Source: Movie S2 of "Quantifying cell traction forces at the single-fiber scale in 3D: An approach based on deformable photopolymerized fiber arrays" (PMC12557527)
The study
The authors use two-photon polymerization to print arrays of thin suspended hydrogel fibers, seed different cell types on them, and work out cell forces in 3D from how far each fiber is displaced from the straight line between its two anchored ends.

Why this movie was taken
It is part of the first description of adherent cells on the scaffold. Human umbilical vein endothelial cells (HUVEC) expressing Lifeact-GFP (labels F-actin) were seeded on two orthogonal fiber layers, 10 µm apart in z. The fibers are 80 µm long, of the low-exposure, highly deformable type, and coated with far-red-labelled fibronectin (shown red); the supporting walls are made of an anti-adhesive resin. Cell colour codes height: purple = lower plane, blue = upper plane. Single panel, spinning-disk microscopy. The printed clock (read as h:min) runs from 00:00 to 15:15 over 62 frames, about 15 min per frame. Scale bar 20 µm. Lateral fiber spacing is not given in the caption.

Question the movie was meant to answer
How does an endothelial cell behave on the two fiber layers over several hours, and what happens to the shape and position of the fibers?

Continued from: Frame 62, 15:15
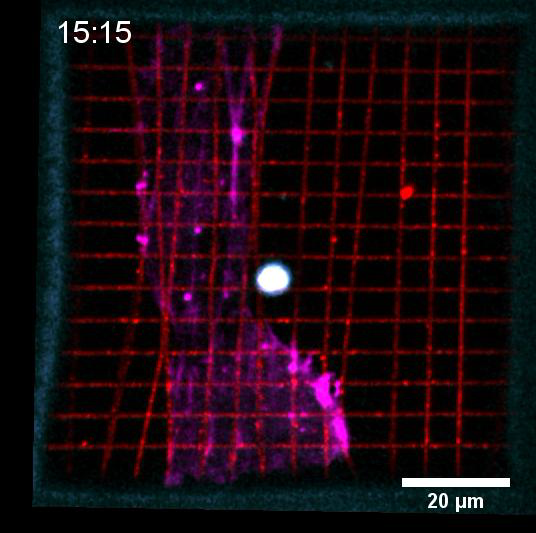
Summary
The HUVEC grips suspended fibronectin-coated fibers, probably through integrins, and its F-actin network pulls on them, probably driven by myosin II. The anchored fibers bend while held and spring straight on release. At 00:00 the cell is compact and already pulls lower fibers inward. By 00:45 it is a spindle along them, and by 01:00 its arms reach along the crossing fibers of the upper layer.

From about 01:15 to 07:30 it probes both layers, repeatedly reversing direction in each and forming a spindle plus lamella (02:45), a four-way spread (03:45) and L-shapes (04:00, 04:30, 06:15). New grip often precedes release of the old (04:45, 09:00), but not always (06:00, 10:30). The last long upper arm collapses by 07:45, leaving a stump that still bends crossing fibers. The stump is gone by 08:00, and the cell then stays on the lower fibers, shifting sideways and swapping ends. At 15:15 it is a broad sheet that is still pulling, with dense F-actin along one edge.

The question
This movie answers it clearly for one cell, but qualitatively. The HUVEC does not settle. It extends, retracts and changes polarity for 15 h, using both layers until about 08:00 and one afterwards. It bends gripped fibers by up to roughly 10 µm, mostly toward its body (00:00, 02:45, 07:45). When layers are shared, both fiber sets bend (04:30, 06:15), and released fibers straighten within about 15 min, so most bending is reversible.

Forces are not measured here, and pull along fibers or in z is largely hidden. The companion force map of this cell (Movie S10) gives a summed contractility of about 115 nN at first and mostly 140–260 nN later. It peaks near 320 nN around 07:15–07:30, with both layers held, and is about 180 nN by 08:00. It also shows gripped crossing fibers drawn out of plane toward the other layer. Late fiber tilt partly reflects shifted scaffold anchors (from 11:30) and a slight turn of the field (14:15). Without more cells or contractility inhibition, typical behavior and myosin's role remain open.

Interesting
1. Pull seems to pass between layers through the cell. Lower fibers lean toward an upper arm and swing back when it retracts (04:00–04:30, 06:15–07:45). Fairly confident. Test: laser-cut an arm or its edge cable and track both layers in z, with and without blebbistatin.

2. Single-fiber pioneer processes often precede sheets (00:45, 02:30, 08:30–09:00), and gaps are bridged first near end walls (06:45, 10:45, 14:30). On other suspended fibers, fibroblasts also send thin lateral protrusions that fill in to force-bearing sheets [PMC7374753]. Fibers yield least near their anchors, so the cell may favor local stiffness. The pattern is moderately certain, the cause is not; wall geometry could also explain it. Test: vary fiber stiffness and spacing independently, and score bridging sites across many cells.

3. After 08:00 the cell shows no convincing upper-layer grip. It is probably not a fixed outcome: another HUVEC, on wider-spaced soft fibers (Movie S9), bridges both layers at its end, and a fibroblast (Movie S1) does so at 15 h. Chance, fiber spacing, fibronectin remodelling, light stress or a lasting adhesion change could explain it. The loss is fairly certain, its cause is a guess. Test: repeat with more cells, lower light doses and swapped layer orientation, imaging paxillin and fibronectin.

